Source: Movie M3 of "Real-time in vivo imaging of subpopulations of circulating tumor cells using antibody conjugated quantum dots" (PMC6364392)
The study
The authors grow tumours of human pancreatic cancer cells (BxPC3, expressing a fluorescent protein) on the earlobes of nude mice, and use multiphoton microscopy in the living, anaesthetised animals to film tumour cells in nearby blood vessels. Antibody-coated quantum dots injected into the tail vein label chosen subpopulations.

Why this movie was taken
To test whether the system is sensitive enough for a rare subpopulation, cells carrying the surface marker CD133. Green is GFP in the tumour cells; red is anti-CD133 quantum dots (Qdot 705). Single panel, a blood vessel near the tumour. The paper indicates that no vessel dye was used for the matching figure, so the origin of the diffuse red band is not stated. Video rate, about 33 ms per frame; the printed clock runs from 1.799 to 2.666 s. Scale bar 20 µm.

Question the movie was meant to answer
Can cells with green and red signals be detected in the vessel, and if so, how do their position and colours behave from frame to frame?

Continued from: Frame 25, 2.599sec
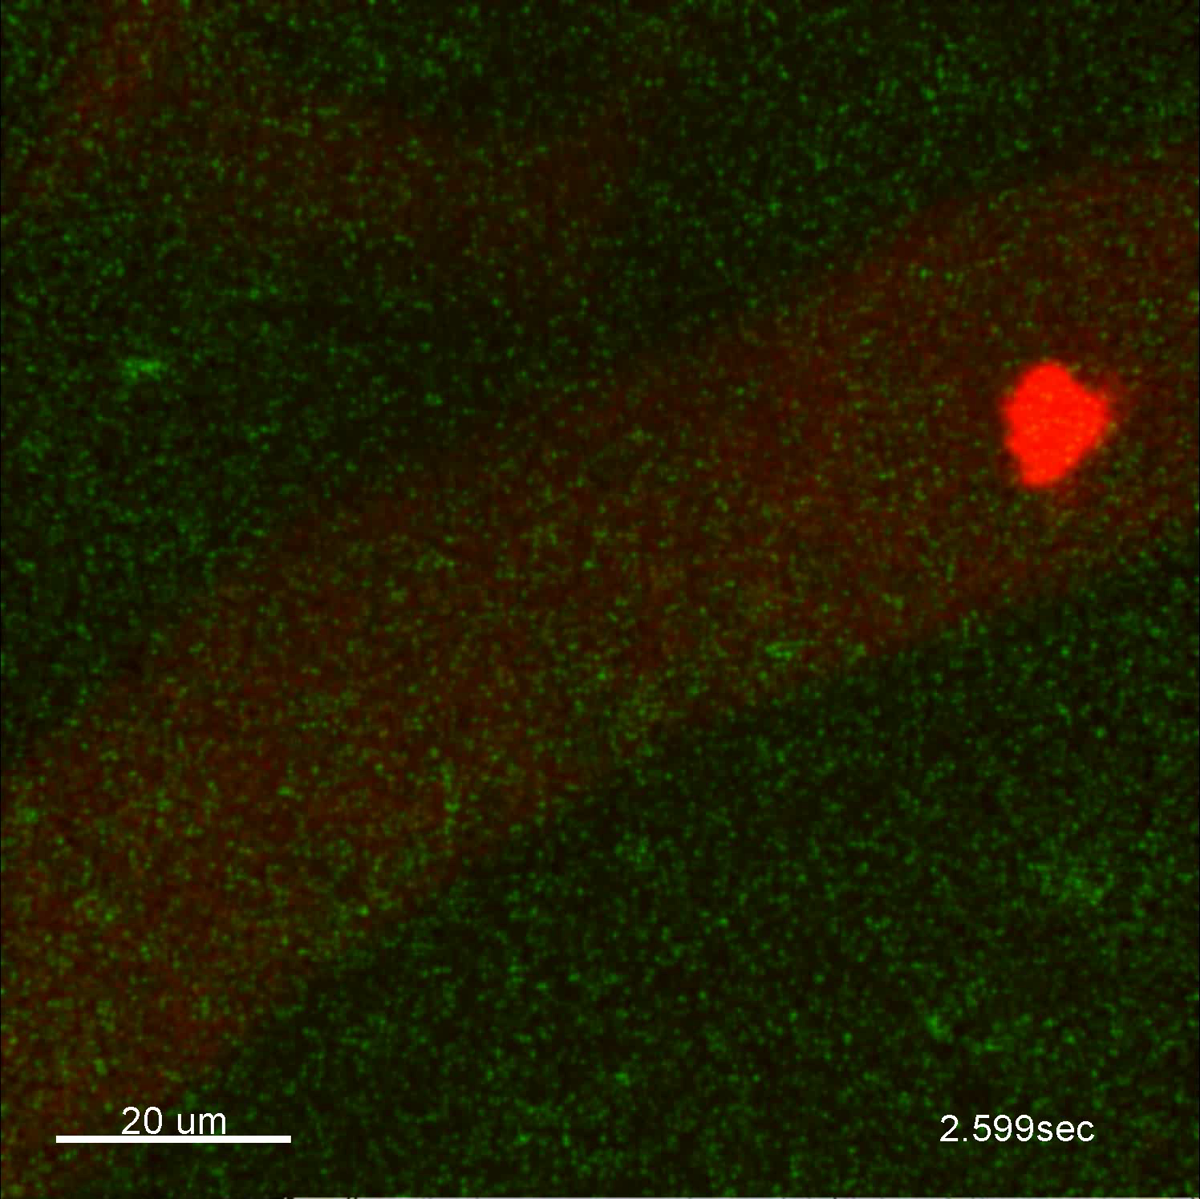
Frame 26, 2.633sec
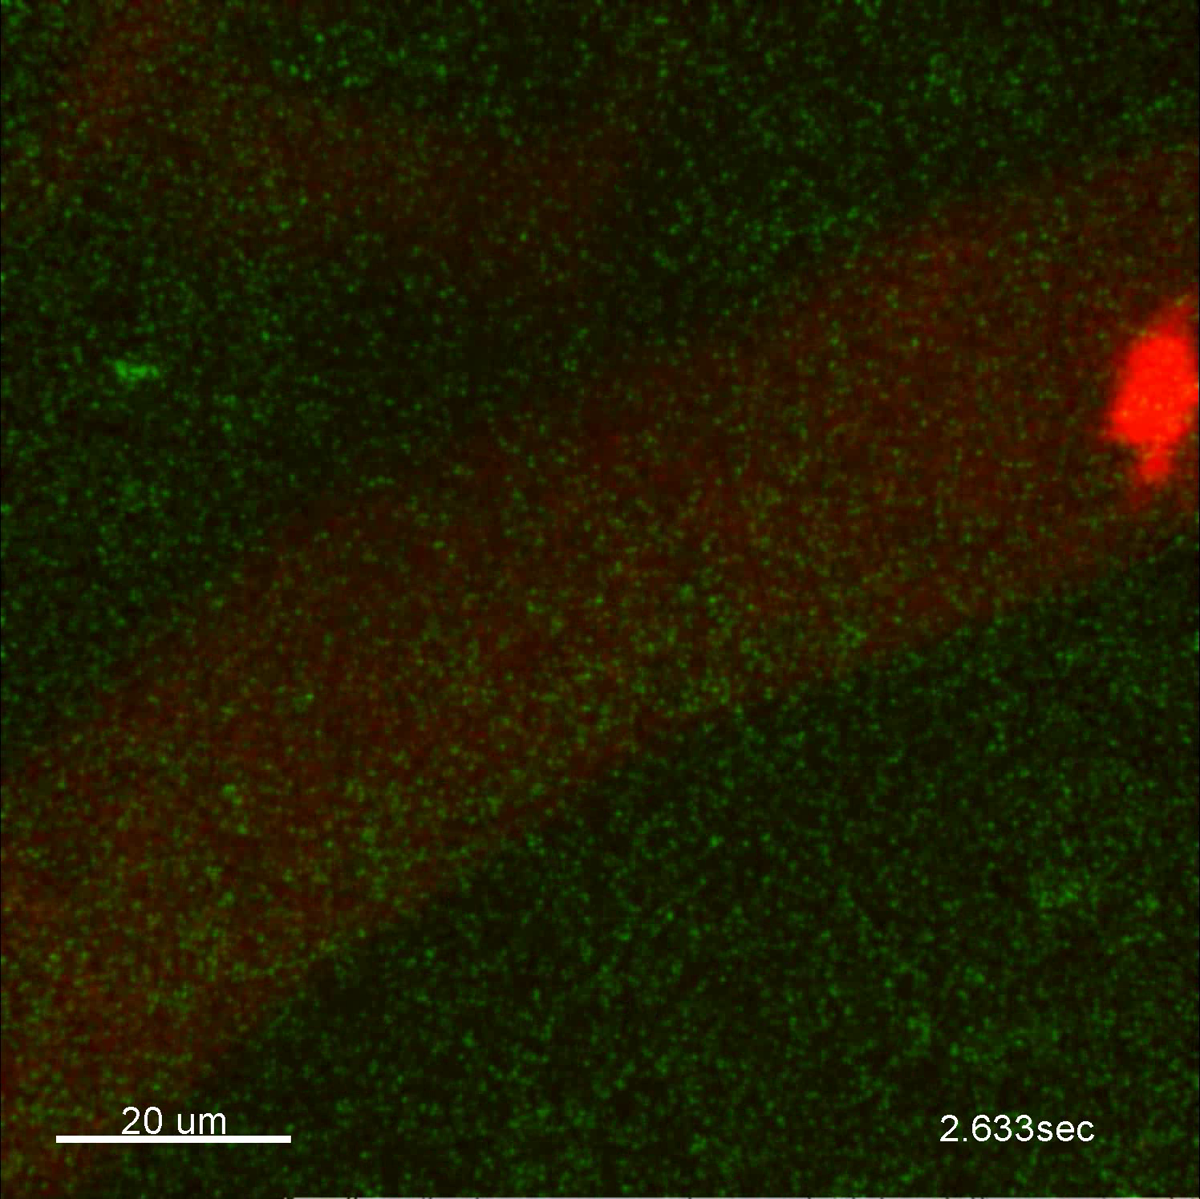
The candidate tumour cell still lies crosswise to the flow, while part of it on the wall-facing side comes into focus. Its bright profile shows no clear further turn; the top leans slightly downstream, as faster plasma toward the lumen centre would cause, but the downstream edge is leaving view and hides part of the shape. A continuing flip is therefore neither shown nor excluded.

A knob about 3–4 µm wide, labelled by anti-CD133 dots, now joins the wall-facing side through a short neck. It lies where the faint fringe appeared at 2.566 s, so an attached piece moving in and out of focus is plausible. A bleb, a small attached cell or fragment, or a dot clump could produce it. The dimmer extension at the other end probably lies out of focus.

Plasma carries the body about 9 µm, near 275 µm/s, without adhesion. GFP-channel specks stay near noise for a sixth interval, leaving tumour origin unproven.

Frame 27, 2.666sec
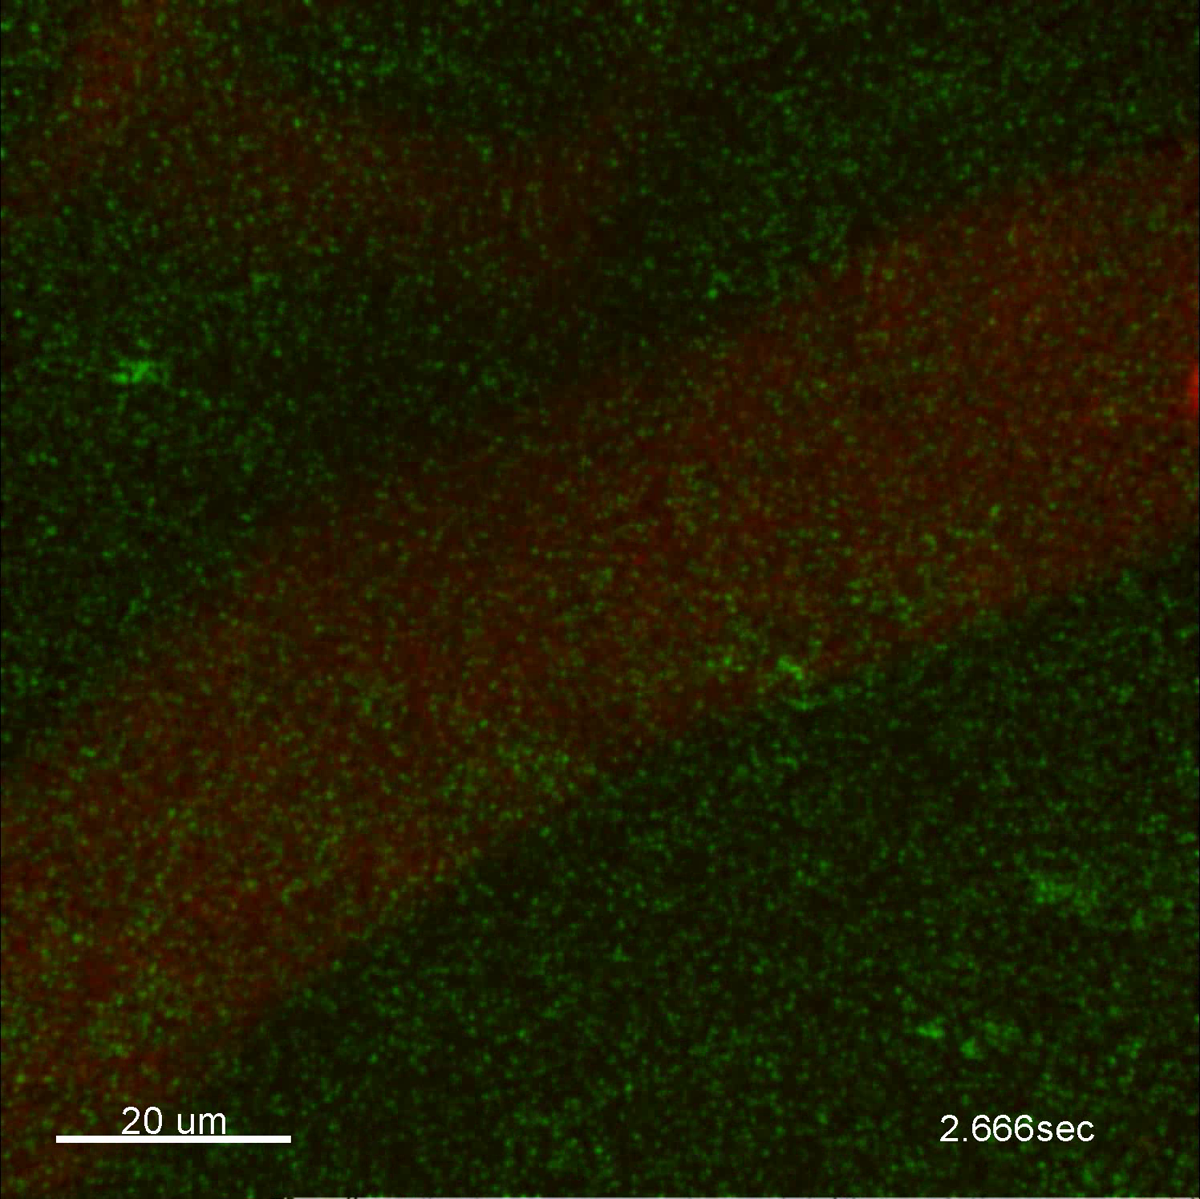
Blood flow has carried the candidate tumour cell out of this stretch of vessel, leaving only a dim sliver of anti-CD133 dot signal, about 4 µm long, where the lumen leaves view. Its trailing edge advanced about 6–7 µm, near 200 µm/s. Continued turning could make this differ from the cell's true speed, so slowing is not established. The cell crossed in about 0.43 s without pausing, and no dot-labelled piece remains at the wall, so free transport fits better than rolling or arrest.

The lumen keeps its diffuse quantum-dot signal, so this is not glare from the bright body; unbound dots in plasma remain plausible. Two GFP-channel patches within about 4 µm of the nearer wall stand above noise but carry no dot concentration. They may be more of the dot-free particles seen along this wall earlier, though one frame cannot show movement.

The vessel has therefore carried one cell-sized body with both signals, but GFP was distinct only from 2.299 to 2.433 s and stayed confined to a patch. A CD133-positive tumour cell is possible; a phagocyte holding tumour debris is not excluded.

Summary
Blood flow carries labelled bodies singly through a vessel about 30 µm wide, probably a venule. At 1.799 s the lumen holds only diffuse quantum-dot signal, plausibly from unbound dots in plasma. Three small anti-CD133-positive bodies, about 2–6 µm across, arrive between 1.866 and 2.066 s. They travel at about 190–415 µm/s, as expected when plasma moves slowly near the endothelium and faster deeper in. Several bodies lose speed downstream, where the lumen widens from about 29 to 33 µm, though not steadily.

At 2.233 s a larger body begins to enter, and it crosses in about 0.43 s at roughly 250–340 µm/s. It is about 8–11 µm long, plausibly one whole cell. A GFP patch moves with it from 2.299 to 2.433 s, swinging from its upstream end toward the lumen-centre side as shear rotation predicts, then falls into noise while dot signal stays strong. Its outline changes from round to lobed, elliptical and kite-shaped, fitting a deformable body turning in shear. It leaves by 2.666 s. Faint GFP-channel particles without dots also move with the flow, some skimming the wall at about 150–200 µm/s. No dot-labelled body visibly rolls on or sticks to the wall, so these were passengers in flow.

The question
The movie answers this partly. It detects one cell-sized body carrying both signals, clearest at 2.333 s, where the GFP patch lies inside the dot-labelled profile and advances with it by about 10–11 µm per frame. Position changes smoothly along the lumen; colour balance does not. Dot signal persists throughout, whereas GFP appears between 2.266 and 2.299 s, peaks at 2.333 s, drops by more than half, holds steady to 2.433 s and is lost by 2.466 s. Orientation or depth probably causes this, since protein cannot be lost so fast. Simple spillover is unlikely, because saturated dots show almost none before and after. The first small body carries a weaker GFP patch at 1.999 and 2.066 s only; the other two show none. Detection is therefore supported, but identity as a CD133-positive tumour cell is not proven: a phagocyte containing tumour debris, or autofluorescence, remains possible.

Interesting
1. The large body's GFP occupies only a patch, unlike evenly spread cytoplasmic GFP. It could be ingested tumour debris, or a thin slice of a dim tumour cell. Its 8–11 µm size fits circulating tumour cells from patients, whose median diameters are about 7.5–12 µm, but also leukocytes at 9.4 µm [PMC7782084]. Confidence is high that the patch travels with the body, low on its identity. Fast volumetric imaging with a leukocyte marker, and sorting such cells for human DNA, would test this.

2. Faint GFP-channel specks without dots drift downstream, most clearly along the nearer wall from about 2.1 to 2.33 s and beside the large body from 2.466 to 2.533 s. Downstream tracks far outnumber upstream ones, so many are probably real. They could be tumour debris, out-of-focus CD133-negative tumour cells, or autofluorescent platelets or leukocytes. Tumour-free mice and a platelet label would separate these.

3. Four dot-labelled bodies arrive within about 0.4 s, two without GFP. They could be shed fragments, dot aggregates, labelled leukocytes or pieces of a broken cluster. The sample is too short for a rate. Isotype-antibody dots and longer recordings would test this.

4. A dim lobe lies on the large body's leading side at 2.399 s and, rimmed, at 2.533 s; a necked knob appears on the wall-facing side at 2.633 s. Either could be a bleb, an attached platelet or cell, or a dot clump. Attachment is moderately likely; its nature is unknown. Membrane and nuclear dyes, with platelet and leukocyte labels, would distinguish them.

